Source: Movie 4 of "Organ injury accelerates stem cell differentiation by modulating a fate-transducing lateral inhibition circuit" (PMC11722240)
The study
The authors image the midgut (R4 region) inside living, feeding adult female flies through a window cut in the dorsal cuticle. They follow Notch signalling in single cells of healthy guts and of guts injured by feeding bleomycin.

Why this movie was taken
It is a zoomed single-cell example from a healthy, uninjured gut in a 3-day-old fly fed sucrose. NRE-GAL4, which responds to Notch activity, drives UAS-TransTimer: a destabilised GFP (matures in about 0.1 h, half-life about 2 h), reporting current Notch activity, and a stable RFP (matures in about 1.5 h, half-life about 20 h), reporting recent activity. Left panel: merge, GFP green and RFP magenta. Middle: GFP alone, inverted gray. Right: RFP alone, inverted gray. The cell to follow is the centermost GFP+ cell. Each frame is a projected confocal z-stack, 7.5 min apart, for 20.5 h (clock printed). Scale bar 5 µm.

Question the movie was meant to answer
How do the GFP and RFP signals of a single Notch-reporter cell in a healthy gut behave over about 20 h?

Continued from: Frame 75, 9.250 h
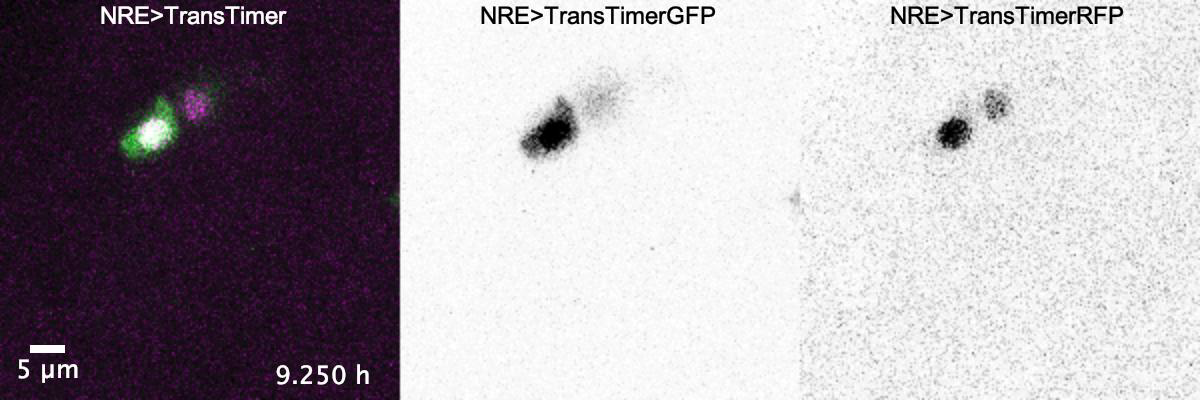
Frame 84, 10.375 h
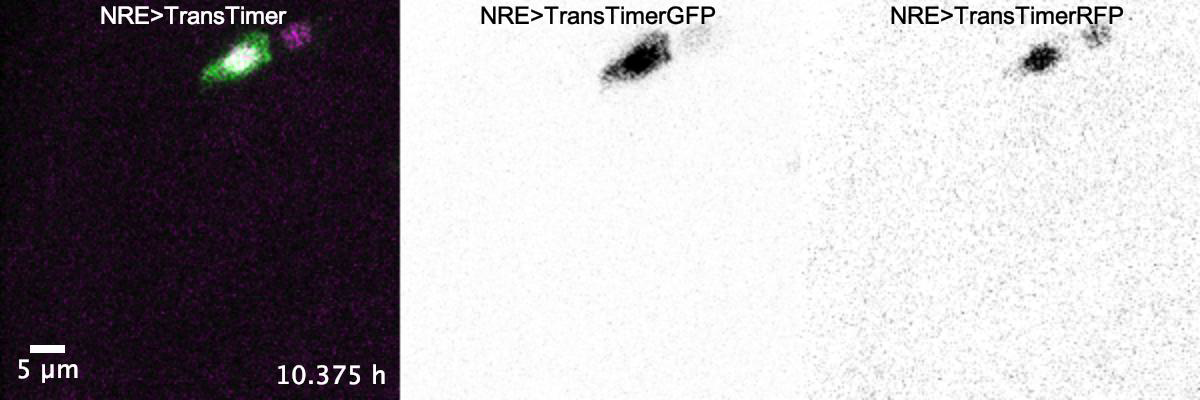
The central cell keeps its Notch response on past five GFP half-lives, when decay alone would leave about 3% of its starting protein. Its core is still nearly saturated, so ongoing signalling remains the best explanation. GFP and RFP thin together at 9.5 h and again at 10 h, then recover within about 15 min, which again fits a depth or shape change rather than a Notch pulse. The cell's point toward its neighbour comes and goes as its other end tapers, leaving a long spindle around the compact RFP core.

The neighbour's broad GFP veil shrinks by 9.5 h, too quickly for decay, as its RFP briefly drops to about a third, so depth accounts for that step. RFP then recovers while GFP stays at roughly a third to a half of its first-hour level, which depth alone would not leave behind. The RFP centres separate from about 7 to 9 µm early on, then hold.

A cell that is probably the far one returns at 9.5 h, about 31 µm away, with strong GFP and RFP much as it had at 9 h, although the pair is dimmed in that frame. Its raised Notch activity therefore persists. Shared gut motion then carries it out again.

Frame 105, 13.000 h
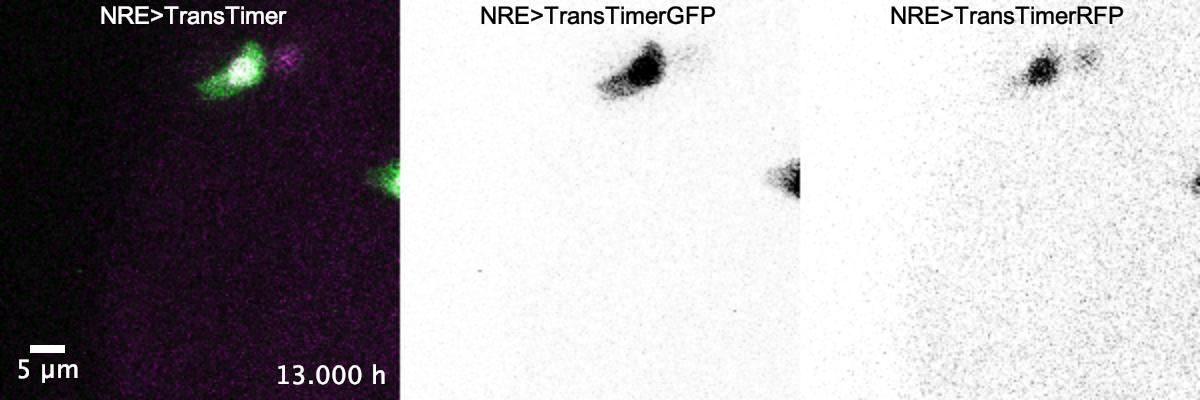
The central cell keeps its Notch response on. At 6.5 GFP half-lives, decay alone would leave about 1% of its starting GFP, yet its core is still nearly saturated and its RFP dense, so signalling has probably been sustained rather than slowly running down. The body flares toward its neighbour's side from 11.25 to 12.5 h, then compacts by 13 h into a round core with a thinner tail.

The neighbour's GFP is now barely visible, about a quarter of its first-hour level, and its RFP is down to less than half. With little new synthesis, 13 h of decay would leave about 64% of the RFP, so past Notch activity is fading beside ongoing activity, with some further dimming from depth. The pair's RFP centres close from about 9 to 7 µm after 11.75 h.

A cell that is probably the far one moves in and out at the field edge. It is most complete at 11.9 h and clear again at 12.5 h, about 26–28 µm away, with GFP as bright as the display allows, roughly twice its starting level, and the strongest RFP it has shown, about ten times its first-hour trace. GFP and then RFP rising over many hours, while the central cell's RFP holds and the neighbour's falls, shows its Notch response increasing.

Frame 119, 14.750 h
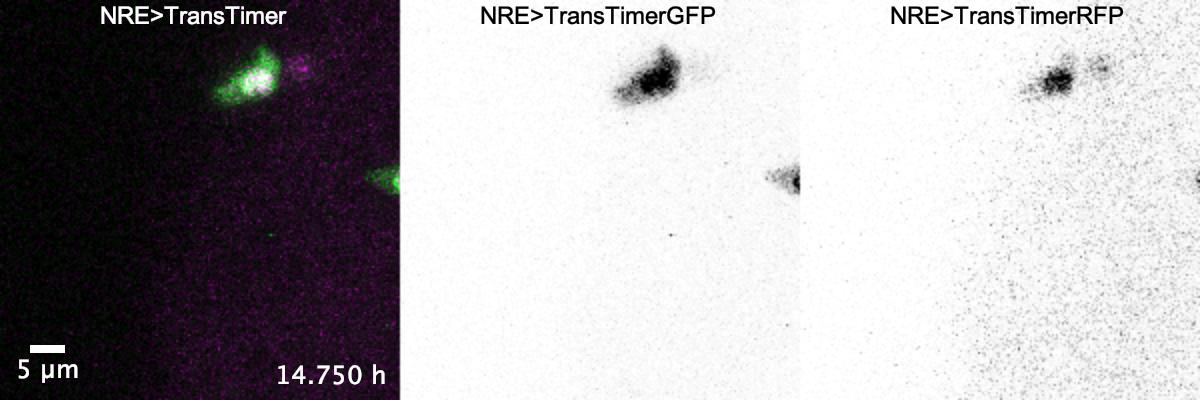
The central cell is still responding to Notch, and no pulse or shut-off appears. At 14.75 h, more than seven GFP half-lives into the movie, decay alone would leave under 1% of its starting protein, yet its core is still nearly saturated. GFP turns grainier around 13.6–13.9 h and a dense core returns by 14.5 h. RFP thins and partly recovers over the same period, so depth or cell shape again explains the dip better than fluctuating signalling. The body shifts from a rounded core with a thin tail to a broader wedge with a short point on its neighbour's side, so the cell keeps reshaping while its signalling state holds.

The neighbour keeps weak, flickering RFP and a trace of GFP, with no sign of reactivation. The RFP centres stay about 7 µm apart through a quiet spell of gut motion, so this proximity has not equalised their Notch states.

The far cell shows only its tapered, GFP-positive end and an edge of RFP, so its signalling trend cannot be judged.

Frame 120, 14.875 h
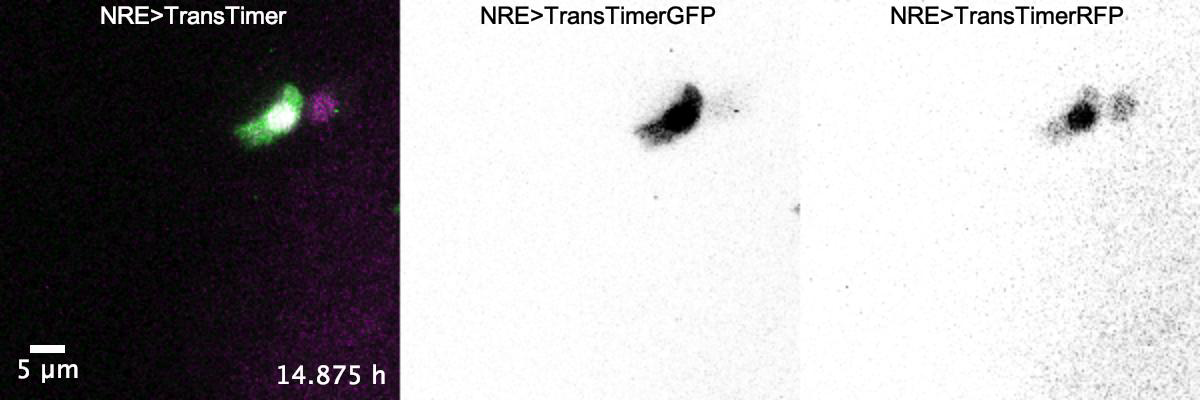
The central cell is still Notch-active, and this step improves our view of it rather than changing its signalling. Its GFP core becomes fully saturated again, while RFP turns denser and now shows faintly in the tail and the point on the neighbour's side as well as in the probably nuclear core. The neighbour brightens too: its RFP fills out into a rounded patch beside a very faint GFP veil. RFP takes about 1.5 h to mature, so a new Notch pulse cannot raise it in both cells within 7.5 min. Gut motion that brings the pair into better depth probably can, since both cells and the far cell's tip all shift about 6–7 µm the same way.

The neighbour's recovery means depth accounted for some of the weak RFP I read as fading at 13 h, though its RFP remains below the central cell's. The RFP centres lie about 6 µm apart, only slightly closer. The far cell has nearly left view, so its signalling cannot be followed.

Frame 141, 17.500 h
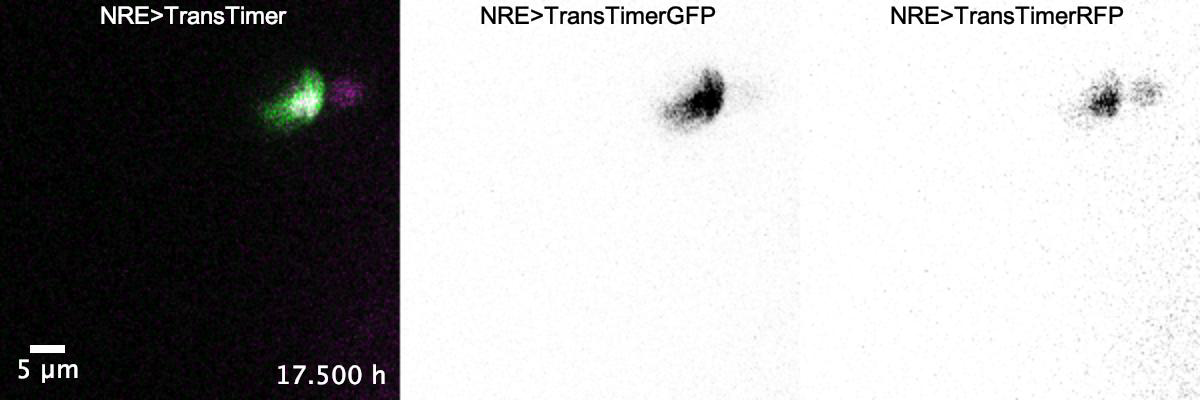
The central cell keeps its Notch response on through a quiet stretch of gut motion. Shut-off at 14.9 h would have cut GFP to about 40% by now, yet its core remains nearly saturated, so reporter production probably continues, with perhaps some help from lingering GAL4. The tail becomes grainier and softer-edged, mostly by 17–17.5 h, so a modest decline cannot be excluded. The bright view of 14.9 h lasts one frame: by 15 h both reporters have dropped back in both paired cells, far too fast for decay. RFP then wavers without a trend while the diffuse tissue or lumen background fades.

The pair's arrangement is unusually stable: the central cell keeps its wedge and its short point, and the RFP centres stay about 6 µm apart as both drift slowly by about 4 µm. The neighbour keeps RFP at a little under half of its first-hour level and a trace of GFP, so hours of close proximity have not reactivated it. The far cell's tip leaves view after about 15.4 h.

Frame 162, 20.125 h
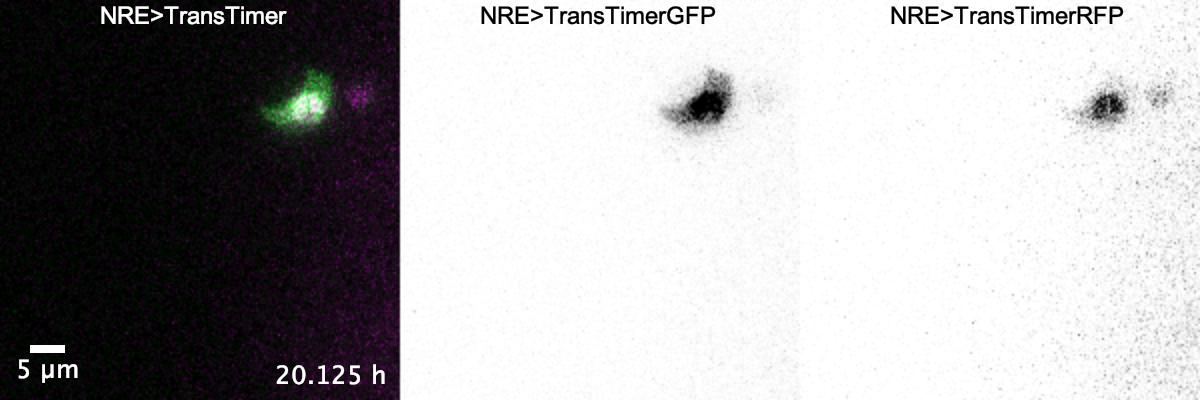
The central cell still holds its Notch response at 20 h, ten GFP half-lives into the movie, when decay alone would leave about 0.1% of its starting GFP. Its core stays saturated, and shut-off at 17.5 h would have cut GFP to about 40%, so signalling is probably sustained, though saturation could hide a modest decline. Its RFP settles into a compact, rounder core, probably the nucleus, while the tail sharpens to a point and the lobe on the neighbour's side becomes grainier.

The pair separates slightly, mostly after 19.25 h: the RFP centres go from about 6 to 7.5–8 µm, and a gap opens at the lobe. Local reshaping or tilt could do this. The neighbour's RFP patch shrinks and fades more than the roughly 9% expected from decay, as the diffuse background rises, so depth probably contributes. It keeps at most a trace of GFP, with no reactivation. Neither cell visibly divides, and their Notch states remain different.

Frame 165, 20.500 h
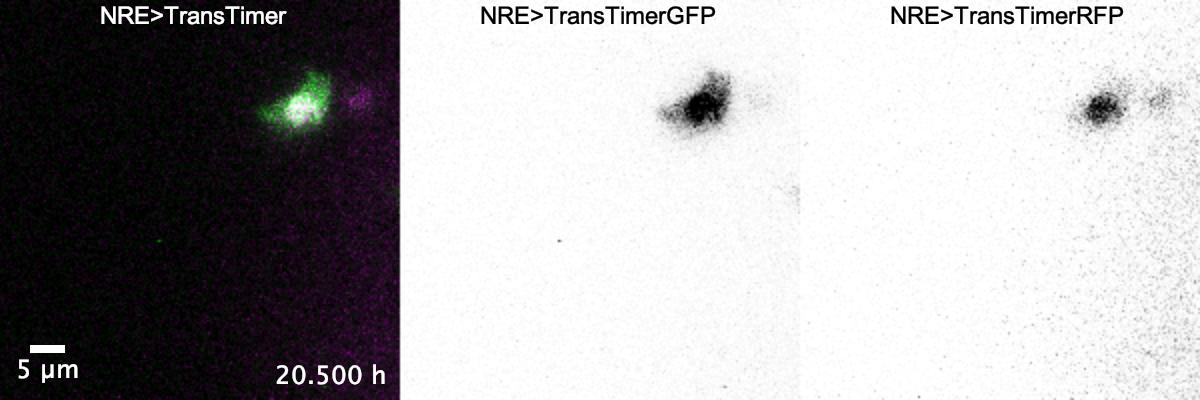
The central cell ends the movie with its Notch response still on, and neither paired cell changes state in these last minutes. GFP decay alone would remove only about 12% here, so the slight graininess in its core carries no signalling information. The neighbour's RFP flickers with at most a trace of GFP, and the RFP centres stay about 8 µm apart. The speck of GFP at the field edge is too small to identify.

Over 20.5 h, then, three nearby cells followed different courses. The central cell sustained Notch activity, with no clear pulse, shut-off or RFP build-up, though less of it is saturated than in the first five hours. Its neighbour ran down, GFP to about a sixth and RFP to about a third of their first-hour levels, and never reactivated. The far cell brightened, GFP first and RFP after, for as long as it could be seen. The central cell reshapes repeatedly, yet it neither divides nor visibly enlarges as a maturing enterocyte should. This fits the "differentiation-poised" enteroblasts described in young, healthy guts, which stay Notch-active for days without becoming enterocytes [PMC8546075]. Saturation could hide slow drift, and no fate marker tests this interpretation.

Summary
In the fly midgut, Delta on one cell activates Notch in another, and strong signalling commits an enteroblast toward the enterocyte fate. TransTimer GFP follows signalling over the past few hours, while RFP keeps about a day's record. The central cell began with strong GFP and RFP and kept both for 20.5 h, ten GFP half-lives, so it must have kept making reporter. Its brief dips (6.0, 6.9, 7.25, 8.1, 9.5, 10.0, 13.6–14.3 h) affected RFP too and recovered, fitting depth or shape changes rather than Notch pulses.

Two other cells did the opposite of each other. The neighbour started with nearly as much RFP but faint GFP; its GFP halved by about 7 h and fell to about a sixth by the end, and its RFP to about a third, so its Notch response ran down. The far cell started with weak GFP and almost no RFP; by 12 h its GFP had about doubled to the display limit and its RFP was about ten times higher, so its Notch response rose. The pair reshaped repeatedly and stayed about 4–10 µm apart, while gut motion carried all the cells around. The paired cells did not visibly divide, and the central cell did not clearly enlarge.

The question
The central cell's GFP stays high and its RFP stays present, so its Notch activity is best read as sustained over 20.5 h. The frames at 0, 7.875, 13.0 and 20.5 h show this: GFP fills the body each time around a compact RFP core, whereas without synthesis GFP would have fallen to about 7% by 7.9 h and 0.1% by the end. The two other cells show that the same recording can reveal a fall and a rise, which makes the steadiness more convincing. How steady it is remains partly open. The fully saturated part of the cell shrinks from about 11 to 5–6 µm², mostly around 5–6 h, which could be a modest decline, a shape change or a change in depth. Lingering GAL4 smooths brief changes, and one cell cannot represent all healthy guts.

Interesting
1. Sustained, falling and rising Notch responses coexist within about 40 µm of one healthy gut. The far cell is the one shown in the paper's upregulation movie: their brightness changes match frame by frame, and there GFP and RFP keep rising after it leaves this view. So Notch state appears to be set cell by cell rather than across the tissue. Confidence is high for the three courses, lower for their cause. Mapping Delta and contacts around each cell would test it.

2. The neighbour's GFP fell with an apparent half-life of about 7 h, much slower than the 2 h of the protein, so reporter production probably dwindled rather than stopped at once; GAL4 delays such decline [PMC6660218]. In other young guts, enteroblasts that detach from their stem cell lose Notch activity while those in contact gain it [PMC8546075]. The neighbour could be such an enteroblast, or an enteroendocrine precursor; its identity is a guess. A membrane marker for contacts, and Delta and Prospero staining after imaging, would test it.

3. The central cell's RFP did not build up despite continued GFP production, although it was mostly below display saturation late on. Long-lived RFP starting well below its plateau should rise substantially in 20 h, so the cell may have been signalling for a day or more already, as a "differentiation-poised" enteroblast [PMC8546075]. Confidence is low to moderate because depth varies. Unsaturated imaging normalised to a constitutive nuclear marker, and longer recordings, would test it.

4. The central cell switched between spindle, teardrop and lobed forms while signalling persisted. Reshaping is fairly certain; active protrusion is not, given gut motion and tilt. In regenerating guts, extended stem cell–enteroblast contact enhances Notch signalling [PMC5510897], so shape could matter. A membrane marker with a muscle or matrix reference, plus Rac inhibition in enteroblasts, would show whether reshaping affects Notch.

